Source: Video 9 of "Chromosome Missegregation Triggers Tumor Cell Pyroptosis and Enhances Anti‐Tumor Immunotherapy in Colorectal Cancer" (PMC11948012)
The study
The authors work with colorectal cancer cells and mice, changing the levels of the transcription factor YY2 and the mitotic checkpoint gene BUB1B, and examine cell division, cell fate and the immune response to tumours.

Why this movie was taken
It is one of a pair comparing HCT116 human colorectal cancer cells carrying a control shRNA (shCon) with cells carrying an shRNA against BUB1B. By the supplementary legend this one is shCon; the file number leaves slight doubt over which of the pair it is. DNA was stained live with Hoechst 33342, so the signal, displayed in green, reports nuclei and chromosomes. Single panel, inverted fluorescence microscope, 37 °C, one image every 5 min. The 13 frames carry a printed clock from 00:00 to 01:00, read as hours:minutes given the 5 min interval. No scale bar is seen in the supplied frames. The authors measure mitotic time from nuclear envelope breakdown to the onset of anaphase.

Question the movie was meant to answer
How does the DNA of the cell change in shape and position over the hour, and when does each change occur?

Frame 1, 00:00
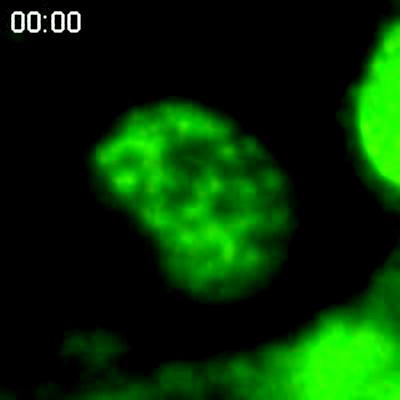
This HCT116 colorectal cancer cell appears to be preparing for or entering mitosis, with its DNA still held in one nucleus. Hoechst shows only the DNA; the envelope, spindle and kinetochores must be inferred. The chromatin is gathered into coarse clumps and short strands around darker pockets, probably nucleoli, which contain little DNA. The smooth, indented outline suggests that the nuclear envelope is still intact. Late G2 or early prophase fits best, although one frame cannot exclude an interphase nucleus with coarse chromatin.

In a normal division, CDK1–cyclin B activity and condensins compact the chromosomes, the envelope breaks down, and spindle microtubules capture kinetochores and align the chromosomes. BUB1B encodes BubR1, which joins Mad2, Bub3 and Cdc20 in the mitotic checkpoint complex. That complex restrains APC/C while kinetochores remain unattached, protecting securin and cyclin B; BubR1 also brings PP2A-B56 to kinetochores to stabilise attachments. This presumed control cell should therefore retain the brake, giving a reference for the time from envelope breakdown to anaphase and for how evenly the DNA separates.

The neighbouring nuclei are too saturated at this display setting to reveal their chromatin state.

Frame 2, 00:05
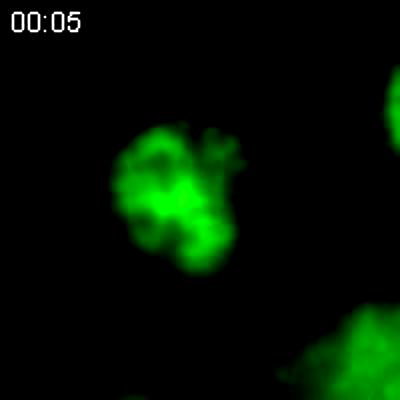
The cell has probably broken down its nuclear envelope and entered prometaphase, since within five minutes the smooth nuclear outline has given way to a smaller, lobed mass of chromosomes. Hoechst now shows thick, dense DNA around a few gaps, with a fainter clump projecting from the side, probably chromosomes not yet drawn into the main group. This supports the earlier reading of late G2 or prophase over ordinary interphase.

Further condensation and loss of the lamina would free the chromosomes, while spindle microtubules and dynein at kinetochores probably begin gathering them inward; in other human cells, actomyosin around the former nucleus also helps shrink the chromosome volume. Rounding of the cell may add to the smaller profile, and because the neighbours also dimmed, brightness alone cannot measure compaction.

No metaphase plate has formed, so many kinetochores are probably unattached and the BubR1 checkpoint should be active. The mitotic timer would start between 00:00 and 00:05.

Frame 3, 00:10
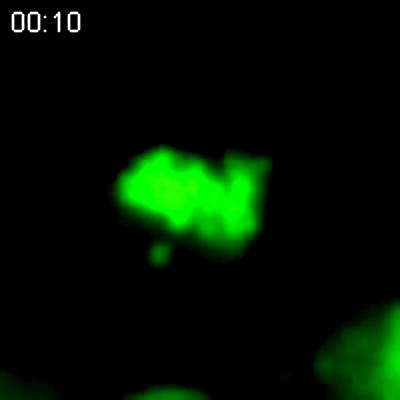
The cell is gathering its chromosomes toward the spindle's middle. The lobed mass with gaps at 00:05 has become a denser, elongated band with ragged edges, which supports prometaphase. Kinetochores probably slide along spindle microtubules, carried by motors such as CENP-E, while chromokinesins push the arms away from the poles; paired sister kinetochores then become attached to opposite poles.

Congression is incomplete. One end of the band is still broad and splayed, and a small DNA body lies apart from its long side, near where a fainter lobe sat five minutes earlier. It is probably a chromosome left behind as the others moved inward, perhaps near a pole, though a fragment or a chromosome joined to the mass out of focus is possible.

If that body carries an unattached kinetochore, it alone can keep producing the checkpoint complex containing BubR1, delaying APC/C and anaphase. The sisters have not visibly separated, so the mitotic timer is still running, about 5–10 minutes after the inferred envelope breakdown.

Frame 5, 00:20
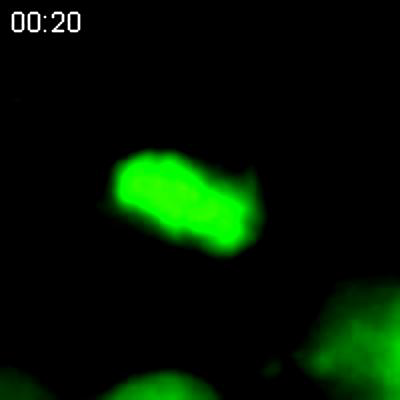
The cell has brought its chromosomes into a metaphase plate, seen nearly edge-on. The ragged band had become a compact bar by 00:15, so most congression was finished within 10–15 minutes of the inferred envelope breakdown. The bar keeps its position and tilt at 00:20, suggesting that sister kinetochores are now pulled toward opposite poles with roughly balanced force while cohesin holds them together.

The separate DNA body is gone by 00:15. It probably joined the plate, which would support the reading of a late-congressing chromosome, though it may have moved out of focus. Faint DNA still spreads from one end of the plate, either chromosome arms or a chromosome not fully aligned.

The plate has not split, so anaphase has not begun, 15–20 minutes after breakdown. Alignment alone does not silence the checkpoint: a few poorly attached kinetochores could still sustain BubR1-containing complexes, and even after silencing APC/C needs minutes to destroy securin and cyclin B. Hoechst cannot tell these apart.

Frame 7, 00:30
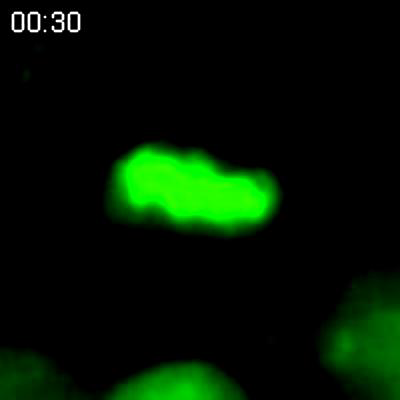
The cell is still holding its sisters together in metaphase, while the plate turns within it. The single bar of DNA swings by roughly 15 degrees, almost all of it between 00:20 and 00:25, then largely keeps its new angle. The neighbouring nuclei shift only slightly, so drift does not explain the turn. The spindle probably rotated with the plate, as in other human cells where cortical LGN–NuMA recruits dynein to pull on astral microtubules, though some rocking in depth could add to it.

The flared DNA at one end has drawn into a rounder end, but fainter DNA now shows along the side of the opposite end. This may be chromosome arms, a tilted part of the plate or an imperfectly aligned chromosome.

No gap has opened along the plate, so anaphase has not begun 25–30 minutes after inferred breakdown, and at least 15 minutes after the plate appeared. That wait fits a working checkpoint, but one cell cannot confirm normal BubR1 levels.

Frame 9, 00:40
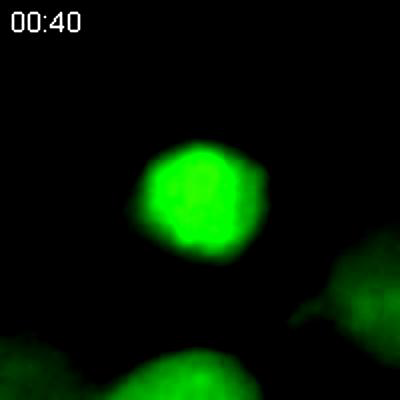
The cell is probably entering anaphase while its spindle tilts out of the image plane, so that the sister sets lie one over the other and no gap can be seen. By 00:35 the DNA broadens into an oval but keeps nearly all its length, as expected if the plate, previously nearly edge-on, tips toward an oblique view. This strengthens the earlier suggestion of rocking in depth; astral microtubules pulled by cortical dynein could drive it. Between 00:35 and 00:40 the DNA then loses about a fifth of its length and becomes a compact, rounded mass.

Tilting alone does not easily explain that second step, because a circular plate turning about its long axis should keep its length. Anaphase would explain it, since sister sets probably narrow as they converge toward the poles. In another HCT116 cell of this study, dividing within the image plane, the DNA shortened along the plate by a similar amount, about a quarter, when its sets first parted. An uneven plate or lost alignment remains possible. The fainter DNA along one side might be a second, out-of-focus set, but could equally be the plate's tilted edge.

Anaphase onset therefore probably falls between 00:35 and 00:40, 30–40 minutes after inferred breakdown, but it is not seen directly.

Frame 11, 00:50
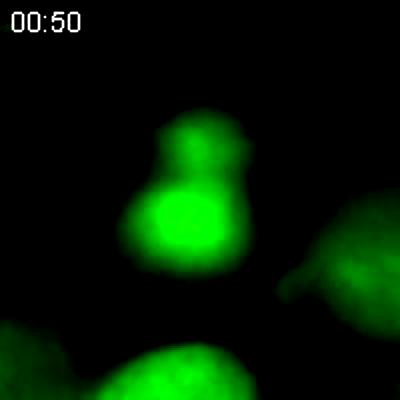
The cell is now visibly in anaphase, pulling its sister chromatids apart along a spindle tilted in depth. The compact DNA mass stretches into a pear shape by 00:45, then resolves by 00:50 into a dense mass and a fainter lobe, joined by a hazy neck. APC/C has probably destroyed securin and cyclin B, freeing separase to cut cohesin; shortening kinetochore microtubules and an elongating spindle would then move the sets apart.

This supports the tilted-spindle reading and makes simple loss of alignment less likely. Separation first shows at 00:45, so anaphase began no later than 40–45 minutes after inferred envelope breakdown. The shortening of the DNA by 00:40 suggests that it had already begun, hidden while the sets overlapped.

The fainter set is probably out of focus, so the brightness difference does not show unequal segregation, though that remains possible. The neck may be blur from both sets, trailing arms, lagging chromosomes or a bridge.

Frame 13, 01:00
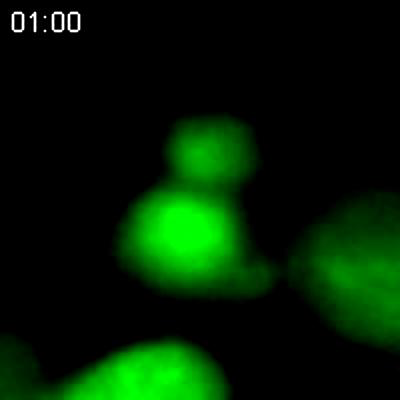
The cell is finishing the separation of its two DNA sets and is probably in late anaphase or early telophase. The haze between them fades, and their centres move about a tenth farther apart by 00:55 and hardly at all after that. The slowing suggests that most visible separation is over, though movement in depth is hidden. The sets end only about half the former plate's length apart, which fits a spindle axis tilted in depth. The weaker neck makes a thick chromatin bridge less likely, but cannot exclude a thin one.

The farther set stays smaller and fainter, with about a third of the other's displayed signal, without obviously blurrier edges, so defocus alone is less secure as an explanation; tilt, the display threshold or unequal segregation could contribute.

The faint tail beside the brighter set is probably not a lagging chromosome: a small DNA body projected from the neighbouring nucleus at 00:50, lay between the cells at 00:55 and now overlaps this set. It could be a nuclear bleb or a micronucleus.

Hoechst shows neither envelope reformation nor cytokinesis.

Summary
This HCT116 cell compacts its genome, aligns it and then divides it between two sets. At 00:00 its chromatin is clumped within a smooth nucleus. By 00:05 the envelope has probably broken down, leaving a lobed chromosome mass. The chromosomes congress into a ragged band by 00:10, with one small DNA body outside it, and form a plate by 00:15. The plate persists through 00:30, turning between 00:20 and 00:25. It then appears to tip in depth, and by 00:40 it has shortened into a rounded mass, probably early anaphase with overlapping sets. Two sets begin to emerge at 00:45, are distinct by 00:50 and are moving apart little by 01:00.

In known biology, unattached kinetochores produce a checkpoint complex containing BubR1 that restrains APC/C. Once it is silenced, APC/C marks securin and cyclin B for destruction, and separase cuts cohesin. The wait at the plate fits a working brake, but Hoechst shows only DNA, and one cell proves neither checkpoint state nor shRNA identity.

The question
The movie answers this partly. The DNA changes from a nucleus (00:00) to a condensed mass (00:05), a band (00:10), a plate (00:15–00:30), a broader oval (00:35), a rounded mass (00:40) and two sets (00:45–01:00). Congression and the final separation are clear. Envelope breakdown is inferred between 00:00 and 00:05. Anaphase probably begins between 00:35 and 00:40, 30–40 minutes later; separation is first visible at 00:45, so 45 minutes is the upper limit. Five-minute sampling and a spindle tilted in depth limit precision. Envelope reformation and cytokinesis are not shown.

From first band to first visible parting this cell takes about 35 minutes, close to the cells in two vector-control movies of the same study (about 35 and 45). The cell in the movie labelled BUB1B knockdown takes about 15. This supports the shCon label and agrees with the faster anaphase known in mammalian cells lacking BubR1 (PMC5155540), but with one cell per movie it does not measure the effect.

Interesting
1. The plate turns, then seems to tip before the sets separate, and the sets end only about half a plate length apart in projection. Cortical dynein may be reorienting the spindle, perhaps so that one daughter lies above the other. The turn is clear; the tipping is moderately sure and its cause a guess. Z-stacks with labelled tubulin and a membrane marker, with and without LGN depletion, would test it.

2. A small DNA body lies outside the band at 00:10 and is gone by 00:15. It may be a late-congressing chromosome that prolongs checkpoint signalling. Confidence is moderate, since it could have left focus. Labelled centromeres and Mad2, imaged every 30 seconds in three dimensions, would show whether it joins the plate and whether its kinetochore signals.

3. A faint DNA body lies just off a neighbouring nucleus at 00:20, a thin projection joins that nucleus from 00:35, and a small DNA body later lies beside the dividing cell. It could be a nuclear bleb or micronucleus, relevant to cGAS–STING signalling. Confidence is low because overlap in depth is possible. Lamin, membrane and cGAS reporters would test it.

